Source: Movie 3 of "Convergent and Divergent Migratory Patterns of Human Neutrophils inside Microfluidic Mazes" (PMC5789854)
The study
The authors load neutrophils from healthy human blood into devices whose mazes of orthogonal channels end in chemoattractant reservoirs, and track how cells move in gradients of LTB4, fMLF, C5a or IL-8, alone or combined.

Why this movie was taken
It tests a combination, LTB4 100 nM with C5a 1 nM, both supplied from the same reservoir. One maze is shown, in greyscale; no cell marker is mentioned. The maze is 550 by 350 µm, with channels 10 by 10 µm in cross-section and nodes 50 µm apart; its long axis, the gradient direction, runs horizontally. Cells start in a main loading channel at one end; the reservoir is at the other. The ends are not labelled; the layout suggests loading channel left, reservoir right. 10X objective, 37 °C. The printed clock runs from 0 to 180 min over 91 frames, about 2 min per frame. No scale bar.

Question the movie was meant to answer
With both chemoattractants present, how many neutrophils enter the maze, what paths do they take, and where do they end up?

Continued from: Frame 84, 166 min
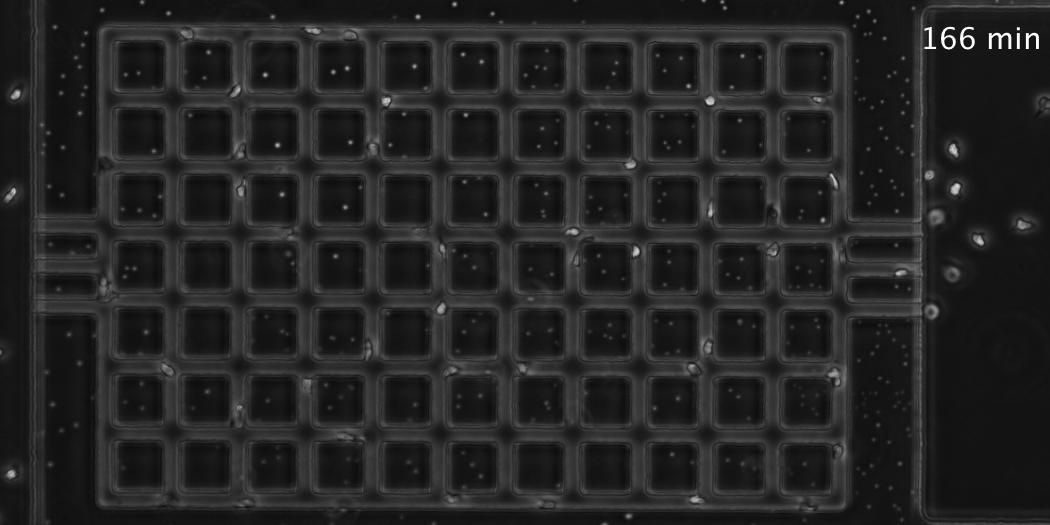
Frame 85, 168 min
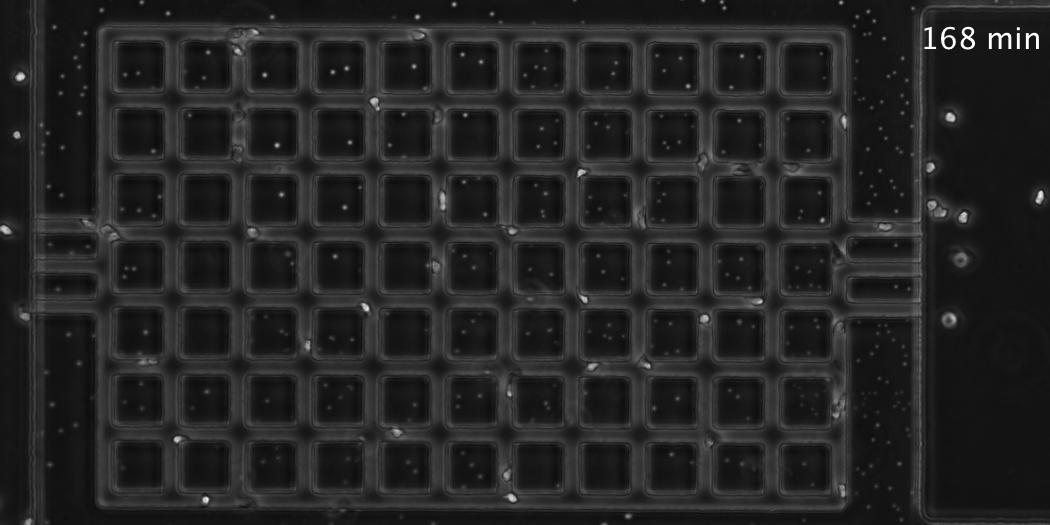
Re-entry from the reservoir now looks more likely, so reaching the source does not hold every neutrophil there. The middle exit has emptied by 168 min, and a dark, stretched cell lies at the maze edge between the top and middle exits. If it came from that passage, it crawled at about 24 µm/min. The visible reservoir population supports this: eight cells before, plus one probably lost from view, and eight now. However, a faint cell already lay along that edge at 166 min, so the match is not certain.

That earlier edge cell could instead be the neutrophil now midway along the top exit, at roughly 25 µm/min, so outward traffic may continue alongside re-entry.

Beside the top exit, a blurred reservoir cell has probably come into focus in a touching pair, as expected if it settled and adhered. At the loading side, a neutrophil occupies the top entrance, either entering or turning back. About 40 cells remain inside, still split evenly.

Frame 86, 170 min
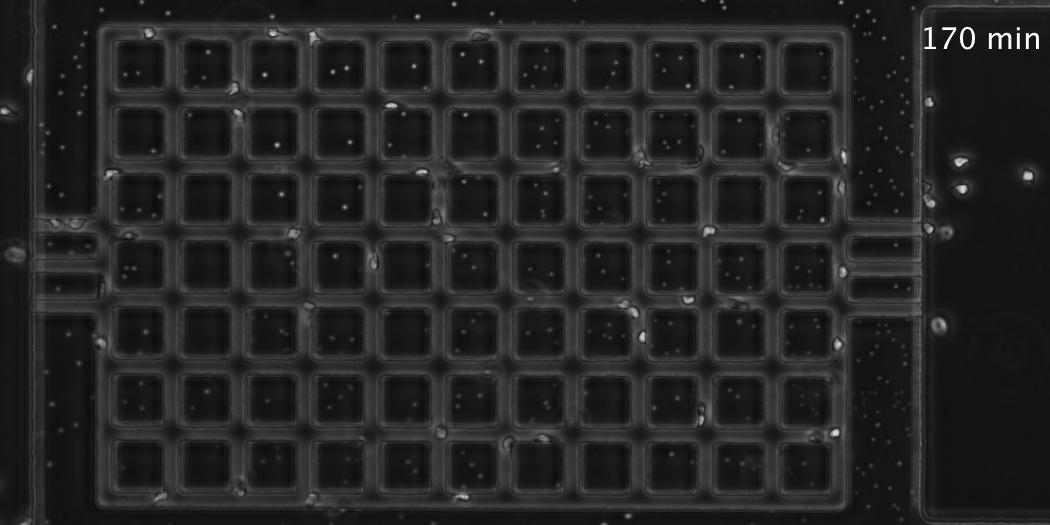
The neutrophil in the top exit has probably entered the reservoir. That passage empties by 170 min as a compact cell appears at its mouth, implying about 16 µm/min. Reservoir bodies rise from eight to about nine, supporting arrival, although a retreat to the maze edge is possible.

The suspected re-entrant cell probably hesitates. The dark, stretched cell between the top and middle exits is gone, and a compact one sits at the maze-side mouth of the middle exit, only about 15 µm away. Retracting and rounding up before repolarising would explain this, so it could now turn either way and re-entry is still not permanent.

Reservoir cells crawl roughly 20 µm in differing directions, including a wedge-shaped, apparently polarised pair away from the wall, as expected with weak guidance. The two blurred cells also shift, so neither seems firmly anchored.

Recruitment continues: two neutrophils occupy the top entrance and another lies just inside. Slightly over 40 remain in the maze, a little under half at or beyond the seventh cross-channel.

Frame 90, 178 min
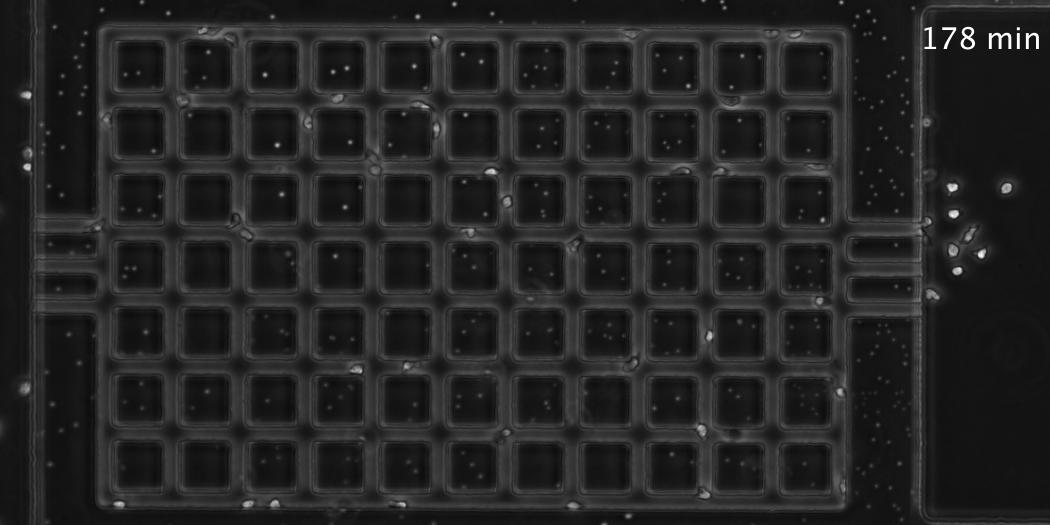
Neutrophils are still being delivered to the reservoir, and new arrivals balance entry. One stretches into the top exit at 172 min, nears the reservoir at about 20 µm/min by 174 min and reaches the mouth by 176 min. Another lies in the lower exit at 176 min and has probably just emerged by 178 min. The suspected re-entrant cell leaves the middle exit's mouth by 172 min and is lost among neighbours at the edge, so re-entry remains unproven.

The reservoir population rises to roughly 11. About five cells now lie within some 50 µm of each other opposite the exits, mostly compact but one elongated. LTB4 exchange could gather them, but recent arrival and chance would too, and the earlier trio dispersed. The blurred cell beyond the lower exit drifts about 5 µm/min and is probably among the sharp ones by 178 min, consistent with settling.

Entry continues through the middle passage at 172 min and the top by 178 min; about 40 cells remain inside, still split evenly.

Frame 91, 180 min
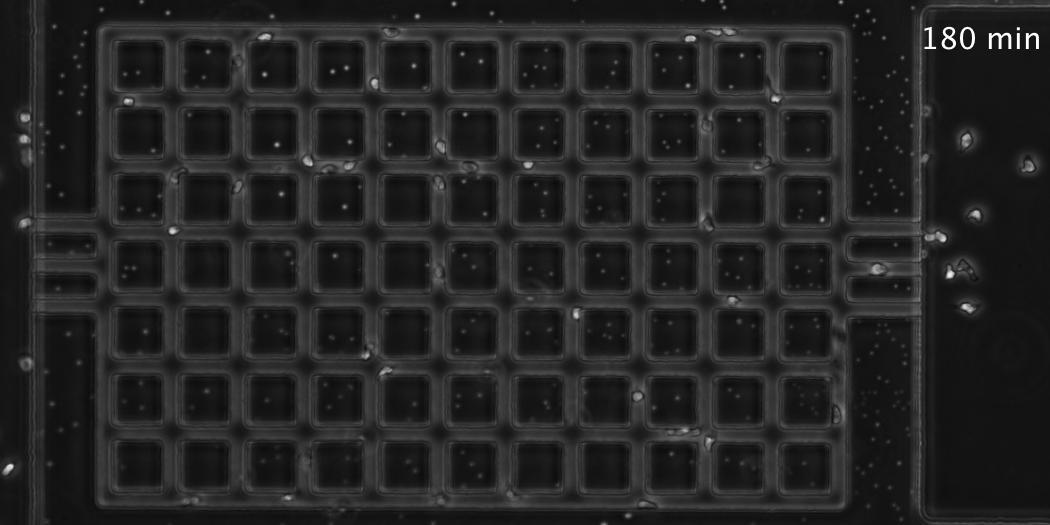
Neutrophils that reached the source remain motile to the end, so LTB4 plus C5a recruits well without fixing every arrival there. The group opposite the exits loosens by 180 min, weakening the case for LTB4-driven clustering. One member of it is probably the flattened, angular cell now spreading beside a compact neighbour. Farther out, another probably crawls nearly 20 µm/min away from the exits.

About 11 neutrophils still lie in the visible reservoir, and one occupies the middle exit. It could be arriving from the far edge or re-entering; either route needs roughly 30 µm/min, so its direction is unresolved.

The cell in the top entrance has probably moved into the maze, and others wait outside. Just under 40 remain inside, slightly fewer than half at or beyond the seventh cross-channel. Over three hours, then, entry is sustained, routes wander, and most visible recruits are still in the maze. Whether the pair outperforms either attractant alone needs the separate conditions.

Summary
Human neutrophils sense LTB4 and C5a through G-protein-coupled receptors; in other work these polarise actin protrusion at the front and myosin contraction at the rear. Here, the cells become elongated and irregular in the loading channel by 6 min, and several are in the maze by 20 min. They advance with many sideways detours: early cells crawl at a median of about 16 µm/min, yet the leading front reaches the fifth cross-channel only by 52 min, about 6 µm/min net. One probable leader later covers nearly 30 µm/min of channel. About two dozen cells occupy the maze and its entrances at 76 min, mostly in the loading-side half. The number inside then levels off at nearly 40 from about 100 min onward. The first neutrophil reaches the reservoir by 106 min. Arrivals cluster around 116–124 and 150–160 min, and then continue more sparsely while new cells keep entering. Reservoir cells go on crawling, changing direction and pausing. At 180 min about 11 are visible there and just under 40 remain inside. The gradient itself was never visible.

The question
This movie answers it partly. At least about 50 neutrophils entered: at 180 min just under 40 lie inside the maze and about 11 in the visible reservoir. This is a minimum, because some reservoir cells leave the view and a few may have returned through the entrances. Paths are wandering, with net drift toward the reservoir: cells occupy every row at 76 min and still use outer edges and cross-channels at 142 and 166 min. Most visible recruits end in the maze, spread over both halves, and a minority in the reservoir (180 min). In the study's single-attractant movies, LTB4 alone (10 nM) put its first cell in the reservoir by about 44 min and some 20 by 60 min, leaving fewer than ten in the maze at 180 min; C5a alone (10 nM) drew in only about a dozen and none reached the reservoir in the frames checked. Doses differ from this mix and each condition is one maze, so the slower delivery here cannot be assigned to C5a.

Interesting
Reservoir neutrophils are not fixed at the source. They crawl, follow the wall in opposite directions and reverse (128–150 min), and a few probably re-enter exits, best supported in the lower exit (156–164 min). Motility is fairly certain; re-entry is tentative. A locally uniform attractant or desensitised receptors could explain it. Labelled nuclei imaged every 10–20 s, with dye-calibrated gradients and higher C5a, would test this.

A lead does not guarantee arrival. The fast cell of 68–76 min probably reaches the far edge by 78 min, enters a corner away from the exits by 82 min, then turns back. Persistent polarity may override weak guidance; confidence is moderate, as its identity is inferred. Junction choices could be compared in uniform and graded attractant.

Arrivals come in bursts, near 116–124 and 150–160 min, with a lull at both ends of the maze around 138–142 min. The far half was already stocked by about 110 min, so supply alone does not set the first burst. The timing is visible, but the cause is a guess: LTB4 relay, gradient change or chance. Blocking LTB4 synthesis while supplying it externally, and comparing arrival intervals with a random model, would help.

